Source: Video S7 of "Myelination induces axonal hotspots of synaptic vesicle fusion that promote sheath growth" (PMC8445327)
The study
The authors image single neurons in living zebrafish larvae to examine how synaptic vesicle fusion along axons, neuronal activity and myelination relate to each other.

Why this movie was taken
It tests a chemogenetic tool. One reticulospinal axon in the spinal cord co-expresses rat TRPV1 tagged with tagRFP (a cation channel activated by capsaicin) and axon-GCaMP7s, an axon-targeted calcium sensor that is brighter when calcium rises. Raw GCaMP fluorescence is shown in a false-colour scale (dark purple to yellow-white, presumably low to high; no colour key given). Top panel: before treatment ("pre-csn"). Bottom panel: with capsaicin ("+csn"; 1 µM, imaged about 15 min after application according to the methods). The two recordings were made one after the other but are played side by side in time under one clock (min:sec), 00:00 to 02:03, 200 frames, about 0.6 s per frame by that clock. Larvae were paralysed and mounted in agarose; exact age for this movie is not stated (imaging generally 3-5 days post-fertilization). No scale bar is visible.

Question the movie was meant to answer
Does calcium signal in a TRPV1-expressing axon differ between the recordings before and during capsaicin, and if so, how and where?

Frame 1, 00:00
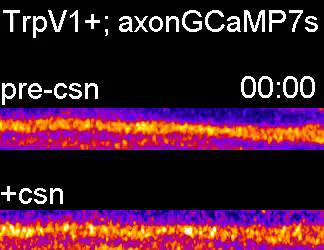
The axon belongs to a reticulospinal neuron, whose brainstem cell body sends it down the spinal cord to drive locomotor circuits. Normally, an action potential depolarises the membrane, voltage-gated calcium channels open, and the calcium that enters can trigger vesicle fusion at presynaptic sites before pumps and exchangers clear it. Axon-GCaMP7s reports that calcium, outlasting each spike and blending closely spaced ones. Paralysis stops the muscles, but the neuron can still fire.

The experiment adds rat TRPV1, which capsaicin opens to admit sodium and calcium. Zebrafish's own TRPV1 is known to be largely capsaicin-insensitive, so the drug should act mainly on this neuron. Calcium could rise directly through TRPV1 or through the spiking it provokes; spikes would probably give brief rises along the whole stretch, whereas local entry could stay patchy.

At 00:00 the untreated axon holds a moderate, fairly even GCaMP signal along its length, consistent with rest. About 15 minutes into capsaicin, the axon is still continuous and mostly in the same range, with more scattered bright spots. These could be local calcium or pixel noise, which one frame cannot separate. Neither recording shows an axon-wide surge yet.

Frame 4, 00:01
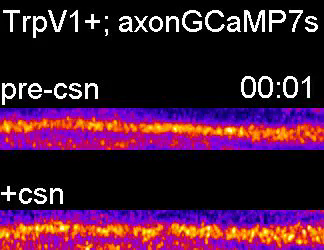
The axon stays at rest in both recordings: over about two seconds, GCaMP shows no rise shared along the imaged stretch, so there is no sign of a spike burst before or during capsaicin. The untreated axon dims by roughly a tenth on the display scale within the first second, more than its later flicker. The tissue beside it dims in step, and the capsaicin recording also starts slightly brighter, so this is probably settling at the start of imaging and not a fall in calcium.

The bright spots in the capsaicin recording are now easier to judge. They appear at different positions in successive frames rather than persisting or spreading. GCaMP7s is known to release calcium slowly, with signals typically outlasting one 0.6 s frame, so real local calcium rises should usually linger in place. Most of these spots are therefore probably detection noise, which weakens the case for fixed patches of TRPV1 entry. A small steady influx, balanced by pumps and exchangers, remains possible, as does depolarisation carried mainly by sodium, which GCaMP would not report directly.

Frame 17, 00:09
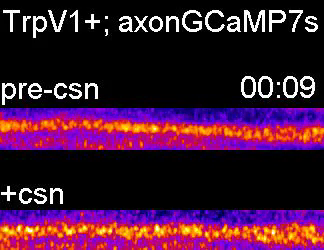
The axon remains quiet in both recordings for roughly eight more seconds: GCaMP flickers but never rises together along the stretch and then decays, as a spike burst should make it do. Before treatment this fits a reticulospinal neuron with little drive to fire. A brief brightening around 00:07 lies at the edge of the untreated strip, beside the axon. It probably comes from a neighbouring process, through activity or a slight tissue shift, and the axon itself does not join in.

Capsaicin has therefore not produced visible repeated bursts in this window. The treated axon looks slightly brighter and grainier, but similar specks fill the tissue beside it, which favours noise over local TRPV1 entry. Regular firing could still hide as a modestly raised plateau, since this slow sensor blends close spikes. Alternatively, TRPV1 current may be below spike threshold or partly desensitised after 15 minutes, as calcium is known to desensitise the channel. Isolated spikes could also escape detection.

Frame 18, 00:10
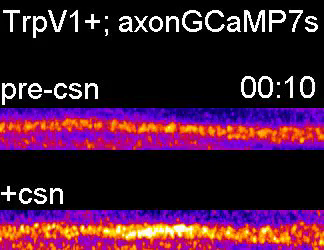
The capsaicin-treated axon now shows its first clear calcium rise, and it is local. Within about a second, GCaMP brightens along one continuous segment, roughly a quarter of the imaged length near its middle, while the axon on either side stays near its earlier level. Many adjoining pixels rise together, unlike the scattered specks before, so noise is an unlikely cause. The untreated axon shows no comparable rise.

A propagating spike should cross this short stretch in milliseconds and raise calcium on both flanks too, unless calcium channels are concentrated in this segment. The pattern therefore favours local entry, perhaps through clustered TRPV1 or voltage-gated channels opened by TRPV1 depolarisation. Because capsaicin bathes the whole axon, something local must set the place and moment; calcium-triggered release from axonal ER could amplify it. Buffers and pumps would limit its spread. A focus shift is possible but would probably affect the flanks too.

This weakens the earlier suggestion that TRPV1 was too weak or desensitised, though one event cannot prove capsaicin caused it.

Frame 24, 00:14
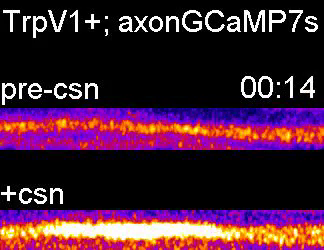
The capsaicin-treated axon now steps from its first calcium rise to a much larger one in the same middle segment. The first rise did not recover in between: it widened and held through 00:11, then within one frame, at 00:12, GCaMP reached the top of the display range. One site that escalates suggests sustained local supply that suddenly increased, either because more TRPV1 or voltage-gated channels opened or because calcium already present triggered ER release. The movie cannot identify which.

Over the next two seconds the high-calcium zone lengthens from about a quarter to half the imaged stretch, mostly toward one end. That front slows as it goes, while the opposite edge stops early. Spread over seconds is far too slow for an action potential. A slowing front fits diffusion of free and sensor-bound calcium from a limited source, against uptake and extrusion. An ER wave that keeps regenerating should hold its speed, although in simulations a failing one also slows [PMC6045568]. Clipping at the top of the scale hides the peak, so part of the widening may be calcium rising in place.

The far flank beyond the stalled edge and the untreated axon show no comparable surge.

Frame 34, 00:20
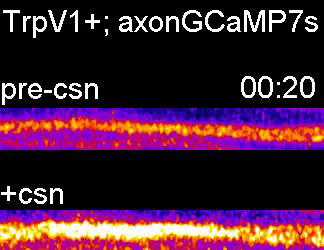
The capsaicin-treated axon now holds its local calcium rise for about six seconds, and the level waxes and wanes instead of simply decaying. Around 00:16, GCaMP falls slightly toward one end of the active zone while the middle stays at the top of the scale; the outermost part of that end keeps rising. By 00:17 the top-of-scale zone covers about seven-tenths of the stretch, its widest so far. It thins and dims through 00:19, then partly recovers at 00:20.

Slow sensor unbinding alone should give a smooth decline, so calcium is probably still being supplied unevenly, as pumps and exchangers remove it. TRPV1 entry, repeated spiking with locally concentrated calcium channels, or ER release could each do this. The 00:16 dip is small, so the renewed widening does not exclude diffusion from one limited source, but an extended source would refill a long segment more easily. Small focus shifts could add to the fluctuations.

The far flank stays lower, and the untreated axon remains steady.

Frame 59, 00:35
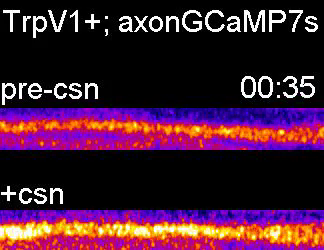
The capsaicin-treated axon now raises calcium in segments that had stayed lower, so the activity is not tied to one hot spot. The middle zone fades from 00:20 to 00:25 as GCaMP evens out along the axon. At 00:26 the previously dim far flank jumps to near the top of the scale within about one frame, while the segments on the other side of the middle briefly dim. The flank eases around 00:28, then surges again, so that by 00:31 the top-of-scale zone runs from the middle through most of the far flank. It has largely subsided by 00:33. At 00:35 the strongest signal is a short segment at the opposite end. That end had already been raised since about 00:17, so its prominence owes as much to the fall elsewhere as to a fresh rise.

The axon therefore probably has several sites able to admit or release calcium, each rising and recovering at its own time. TRPV1 along the membrane could supply them, with ER release or local spike-driven entry as alternatives. The abrupt far-flank rise argues against diffusion alone, and focus drift could exaggerate regional differences.

Between surges, calcium still looks higher than before the first event, suggesting continued entry or incomplete clearance. The untreated axon stays steady.

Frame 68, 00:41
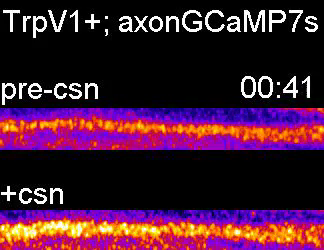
The capsaicin-treated axon now keeps calcium raised near the end that was brightest at 00:35, without another surge like those at 00:12, 00:26 or 00:31. GCaMP there eases at 00:37 as the high zone extends inward, strengthens at 00:39, then fades slowly. By 00:41 the highest signal lies slightly inward of that end, while much of the middle has dropped about halfway back toward its quiet level and the far flank is almost back to its own.

Six seconds with a partial rebound is longer than slow sensor unbinding readily explains, so calcium is probably still entering or being released there while pumps and exchangers remove it. The middle and far flank are meanwhile clearing, so supply and removal are balanced differently from segment to segment. The inward shift could be diffusion, or neighbouring sites becoming active as the end recovers. Part of the source may also lie beyond the imaged stretch, and focus drift could contribute to the smaller changes.

The untreated axon stays steady. The brightening at the edge of its strip at 00:41 lies beside the axon, probably in a neighbouring process, as at 00:07.

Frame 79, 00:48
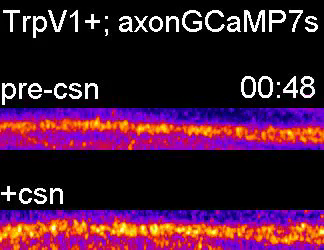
The capsaicin-treated axon now clears the calcium held near one end, leaving the middle as its brightest region. From 00:41 to 00:44, GCaMP stays high near the end and in the segments just inward of it, while the middle holds steady or gains slightly. At about 00:45 the inner segments drop to their quiet level within about a second and the end follows over two to three seconds. The middle persists longer and fades only partly by 00:48, when the signal is lower and more even.

The handover of the brightest position therefore comes mostly from loss at the end and not from a crest travelling inward, so it gives little evidence for a calcium wave. The middle probably keeps some supply of its own, through TRPV1, voltage-gated channels or ER release, or simply clears more slowly. Focus drift remains possible, but the middle does not dim in step.

The rapid fall shows that pumps and exchangers can still outpace supply once local entry or release stops. The far flank takes little part, and the untreated axon shows only flicker.

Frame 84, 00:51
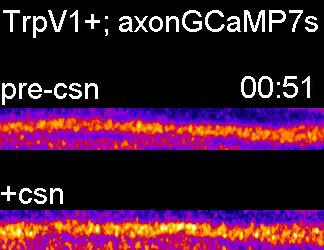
The capsaicin-treated axon produces a small local calcium rise near its middle, only a second or two after the end has cleared. GCaMP begins to brighten in a short segment at 00:49 and peaks at 00:50, with adjoining pixels rising together. It then softens, but the middle remains slightly above its early quiet level at 00:51. The limited rise on both sides again gives no sign of an axon-wide spike burst.

The middle has become active without a preceding large surge beside it. That fits repeated or continuing local supply better than leftover calcium simply spreading, whether through TRPV1, voltage-gated channels or ER release. Because the middle had not fully recovered, this may be one crest on a raised, fluctuating level and not a separate event. Its modest size could reflect brief entry, or a source still partly desensitised or depleted; the movie cannot distinguish these.

The untreated axon shows only brief, shifting flicker.

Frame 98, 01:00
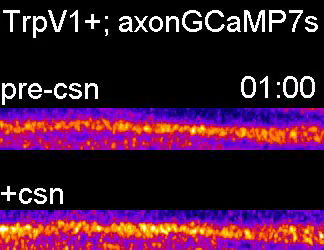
The capsaicin-treated axon enters a lull: over about nine seconds it makes no surge like those at 00:12, 00:26 or 00:31. The middle nevertheless stays the brightest part throughout, slightly above its level before the first event, while its neighbours and the far flank return close to theirs. The quiet is broken only at 00:59, when one end brightens abruptly over a short segment, reaching the top of the scale in patches, and eases by 01:00.

A middle level held for this long outlasts slow sensor unbinding, so a small calcium supply probably continues there in near balance with pumps and exchangers. The brief end rise shows that this site can still open channels or release stored calcium, but on this occasion the activity does not spread. A large episode would then need something extra, such as more channels opening together or ER amplification. Channel recovery or store refilling might set the pause, but the movie cannot show either. Differences in background between the recordings limit how far their resting levels can be compared.

The untreated axon remains quiet; its bright specks change position between frames, as noise would.

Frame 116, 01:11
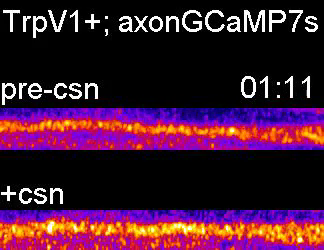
The capsaicin-treated axon stays without a large surge, but small calcium rises keep appearing at two places. The end that flickered at 00:59 brightens again around 01:00–01:01, and once more near 01:06, when the rise reaches slightly farther inward before it clears within about two seconds. At 01:09 GCaMP brightens in the middle segment across a cluster of adjoining pixels, a few reaching the top of the scale, and it stays modestly raised to 01:11.

The end and middle rise at different moments, which supports separate, easily activated stretches and not one shared source. Denser TRPV1, voltage-gated channels or nearby ER could explain the preference, but the movie shows none of them. Each rise is small and mostly local, so there is no clear sign of axon-wide firing. Their failure to spread suggests that buffering and clearance can contain small loads.

The far flank looks slightly less dim from about 01:08, a change too close to the flicker to call calcium entry.

The untreated axon remains quiet. Its brightest speck at 01:11 is small and isolated, with no rise in the axon around it, so noise is the likelier explanation.

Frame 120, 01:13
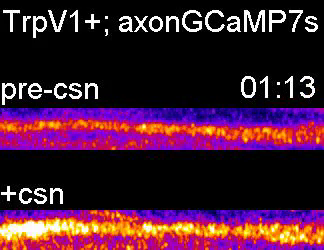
The capsaicin-treated axon breaks its lull with an abrupt, large calcium rise at the end that had made the small rises. The middle rise eases by 01:12. Within one frame, about 0.6 s, GCaMP then reaches the top of the scale over roughly the outer sixth, grading down toward the middle. Such a sudden onset suggests many channels opening together, or rapid ER release, rather than calcium diffusing from the fading middle. The source may lie partly beyond view, so a wave arriving from outside remains possible.

The rest of the axon, including the far flank, brightens modestly in the same frame. A shared rise this fast fits a spike or burst invading the whole stretch, with calcium entry strongest at this end, better than diffusion does. It rests mainly on one frame, so a brief change in focus or brightness remains possible.

A thin process beside the axon, seeming to meet it inward of the hot segment, brightens at the same time. It could be a collateral branch, which reticulospinal axons are known to send off at intervals [PMC11427734], or a neighbouring process; a slight tissue shift could also bring it into focus.

The untreated axon shows only flicker.

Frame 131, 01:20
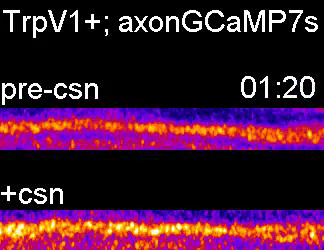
The capsaicin-treated axon builds its end surge for about two seconds, then clears most of it. From 01:13 to about 01:15, GCaMP at the top of the scale lengthens from roughly the outer sixth to about a quarter of the stretch, with a weaker rise through the middle. The supply therefore probably outlasted the abrupt onset, through channels staying open, repeated spiking or continued ER release, although clipping hides when calcium peaked.

The middle does not clearly outshine the end. Spread from the end plus modest local entry could explain this, without a self-renewing wave. The high zone shrinks from about 01:16, and by 01:20 the signal is much more even, although the end is still somewhat raised. Pumps and exchangers therefore remove most of a large load within about five seconds, with some residual calcium or continuing supply.

The thin side process fades by 01:15 while the end remains high, which weakens the idea of shared activity, though a thin collateral could clear calcium faster. The untreated axon stays steady.

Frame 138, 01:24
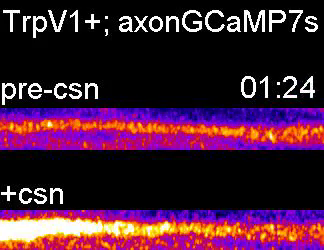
The capsaicin-treated axon launches another large calcium surge from the end that fired at 01:13, about ten seconds later. GCaMP keeps evening out until 01:23, then reaches the top of the scale across roughly the outer fifth within one frame. By 01:24 the saturated zone covers nearly a third of the stretch, more than the previous surge reached. Calcium there had first fallen to about the level of the neighbouring axon, so this looks like a fresh bout of entry or release rather than the earlier load rekindling, and any channel desensitisation or store depletion from that load had largely reversed.

The inward front advances quickly at first and then slows, with a graded rise ahead of it. That suits near-simultaneous local entry followed by diffusion, although clipping blurs how much is travel and how much is calcium rising in place. The source may still lie partly beyond view. The far half barely responds, again arguing against uniform spike-driven entry.

The untreated axon shows only an isolated bright speck, probably noise.

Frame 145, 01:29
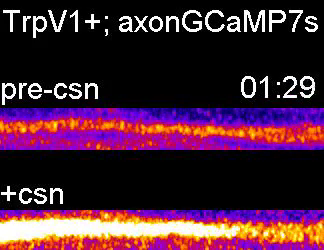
The capsaicin-treated axon turns its end surge into the most extensive calcium rise so far. From 01:24 to 01:28, GCaMP at the top of the scale lengthens from nearly a third of the stretch to about seven-tenths, pausing briefly around 01:26 before advancing again and levelling off by 01:29. This renewed advance corrects my 01:24 reading: diffusion from the end alone should keep slowing and weaken with distance, so segments ahead are probably adding calcium in turn. Calcium-triggered ER release, or TRPV1 and voltage-gated entry recruited along the way, could each do this. It remains far too slow for one action potential, though accumulating spikes could bring successive regions to saturation.

Unlike at 00:45, when the end cleared while the middle held, the end stays saturated as the middle joins, so supply there probably continues or clearance is overwhelmed. The far flank now brightens modestly too, making this activity less local than before.

The untreated axon stays steady.

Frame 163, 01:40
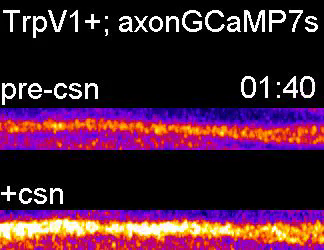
The capsaicin-treated axon holds its calcium load for about seven more seconds, then begins to clear it along most of the active zone. By 01:31 the top-of-scale zone reaches about three-quarters of the stretch, only slightly farther than at 01:29, and the far flank brightens too. The zone then fluctuates around that length until 01:36, thins by 01:38, and breaks into patches by 01:40.

The end surge at 01:13 largely recovered within about seven seconds; this one has lasted roughly 17 and is still raised. Supply therefore probably continued, through TRPV1, repeated spiking or ER release, or the load overwhelmed pumps and exchangers. Mitochondria, known to take up large loads and return them slowly, could also prolong it, but clipping hides any earlier decline.

The inner edge draws back and the middle breaks up first, with the end following by 01:40. The end may simply have held more calcium, or its supply may have lasted longer. The middle dims in several patches and not behind one clean retreating front, which still fits clearance spread along the axon. The untreated axon stays steady.

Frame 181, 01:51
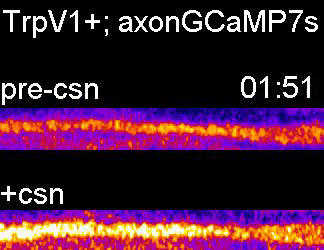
The capsaicin-treated axon re-ignites its end before the previous calcium load has cleared. Around 01:41–01:42 GCaMP strengthens briefly along the whole stretch, including the far flank, and returns to the top of the scale over roughly the outer fifth. The end keeps strengthening through 01:44 while the middle and far flank thin, so it is drawing on fresh entry or release rather than sharing in a general rise. At 01:46 the middle rises again: within about two frames the high zone grows from over a third to more than half the stretch. It holds until about 01:49 and breaks up by 01:51 as end and middle dim together.

This is the third large surge from this end, after gaps of about 10 and 18 seconds, so the site is repeatedly excitable but not a regular pacemaker. The brief axon-wide rise fits a spike burst, with a change in focus as an alternative. The abrupt return of the middle is too nearly simultaneous for diffusion from the end alone and suggests recruited entry or ER release, or further spiking, in tissue already loaded.

The side process brightens around 01:45 and 01:48–01:49, which partly revives the idea of a collateral sharing the activity. The untreated axon stays steady.

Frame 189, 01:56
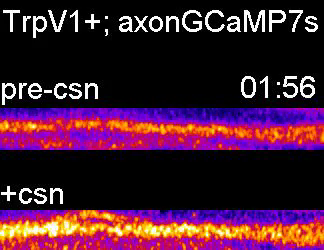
The capsaicin-treated axon clears its third end surge only partway, then rebounds. From 01:51 to 01:54, GCaMP drops from the top of the scale to a patchy, still-raised level along the end and middle together, again suggesting distributed removal by pumps and exchangers. At 01:55 it strengthens across roughly the outer third, with smaller rises in the middle and far flank. By 01:56 the far flank has eased a little, but the end remains raised. Slow sensor unbinding cannot produce a rebound, so a pulse of TRPV1 entry, spiking or ER release probably interrupts clearance. Near-simultaneous rises at separated places leave room for a spike burst with uneven calcium entry.

The side process brightens with the rebound and is still strengthening at 01:56. Shared activity in a collateral fits, but the process arches away and back toward the axon, and a faint arch lies in the same place throughout both recordings, so it may equally be a steady neighbouring process coming into focus.

The untreated axon stays steady.

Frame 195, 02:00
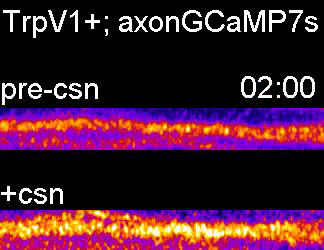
The capsaicin-treated axon now has its highest calcium in the middle, as the rebound at the end decays. GCaMP at the end eases after 01:57, while a segment around and just past the midpoint, already raised at 01:55, stays high and reaches the top of the scale in patches. It fluctuates but is still high at 02:00, whereas the far flank brightens only slightly and unevenly.

As at 00:45, the middle outlasts the end. It is probably still receiving its own calcium, through TRPV1, voltage-gated entry or ER release, since a level held for about three seconds is longer than slow sensor unbinding readily explains. However, the tissue also begins to shift: the outline of the far axon moves sideways and the side process comes clear along its whole arch. Part of the fall at the end, and of the uneven rise in the far flank, may therefore be the axon changing its position in the focal plane and not calcium.

The side process stays bright from 01:57 to 01:59 and fades somewhat by 02:00 while the middle stays high, so its signal does not simply follow this segment. The untreated axon shows only flicker.

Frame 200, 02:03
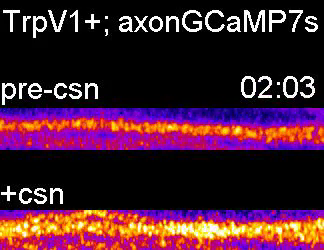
The capsaicin-treated axon ends the movie with calcium still high just past its midpoint, which has now been its brightest segment for about six seconds. GCaMP extends into the near part of the far flank around 02:01, and by 02:03 the strongest signal is again concentrated in the middle. Diffusion and clearance alone should have flattened such a peak, so local supply probably continues, through TRPV1, voltage-gated entry or ER release. The axon's outline keeps shifting sideways over these seconds, so small regional differences may partly reflect focus. The side process stays visible at a fairly constant level, as a structure newly in focus would.

The untreated axon finishes as it began, with flicker but no clear calcium surge in two minutes. The recordings therefore differ clearly: with capsaicin, calcium rises repeatedly, in different segments, for seconds at a time. That fits TRPV1 activation, but one axon recorded in sequence, without a TRPV1-negative or vehicle control here, cannot prove it. Nor can GCaMP alone separate direct entry from spiking or ER release, or show whether vesicles fused.

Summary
A reticulospinal axon normally admits calcium when spikes open voltage-gated channels, and pumps and exchangers then remove it. TRPV1 adds a capsaicin-gated route for calcium and sodium. Axon-GCaMP7s reports the resulting calcium, not its source.

The untreated axon stayed near rest throughout, with only flicker. The capsaicin-treated axon was also quiet for about ten seconds. Its middle then brightened at 00:10, escalated at 00:12 and stayed raised, with fluctuations, to about 00:20. The far flank surged at 00:26 and, with the middle, again by 00:31. The opposite end, raised since about 00:17, stayed brightest from 00:35 and then cleared around 00:45, leaving the middle brightest. During a lull the middle stayed slightly raised, and the end made small rises at 00:59 and 01:06. That end surged at 01:13, 01:23 and about 01:42. The second surge spread over about three-quarters of the stretch by 01:31. Calcium partly cleared by 01:54, rebounded, and ended highest just past the midpoint at 02:03.

Repeated local supply, opposed by clearance along the axon, probably explains this pattern. Spread over seconds is too slow for one action potential, but brief rises along the whole stretch (01:13, 01:41, 01:55) leave room for spike bursts.

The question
Yes, the calcium signal differs. With capsaicin, this axon shows repeated, seconds-long rises that change segment. They favour the middle and one end, while the far flank responds less often, though it surged strongly at 00:26–00:31. Before treatment there is no clear surge in two minutes. The contrast is plain at 00:20 and 01:29; 00:00 and 01:00 show that the treated axon can return near its quieter level, and 02:03 shows patchy activity persisting.

The movie answers whether, how and where clearly for this axon, but the cause only partly. It shows one axon, recorded in sequence, without a vehicle or TRPV1-negative control. Clipping hides peak size, and differing background limits comparison of resting levels. A tissue shift in the last seconds affects regional comparison there.

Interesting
1. The far flank often stays low while neighbouring segments saturate (01:29), yet surged at 00:26, so it is able to respond. Channel density, ER or myelin could set these domains; myelin might restrict entry. I am fairly sure of the pattern but unsure of the cause. Imaging TRPV1-tagRFP, ER and a myelin reporter along the same axon would test it.

2. The surge that began at 01:23 spread over seconds, paused and then resumed, whereas the middle rejoined within about two frames at 01:46. This could be an ER-assisted calcium wave, recruited TRPV1 entry or accumulating spikes. Confidence in any one is low. Faster, unclipped imaging with voltage recording, sodium-channel block and ER-store depletion could separate them.

3. A thin process beside the axon brightens around 01:13, 01:29, 01:45 and 01:48, and is clear from 01:55 to the end. A faint arch is present there in both recordings. Reticulospinal axons are known to send off collaterals [PMC11427734], so a collateral is plausible, but its signal follows the axon inconsistently and the late clarity coincides with a tissue shift. A membrane label and volumetric calcium imaging would show whether it connects and participates.

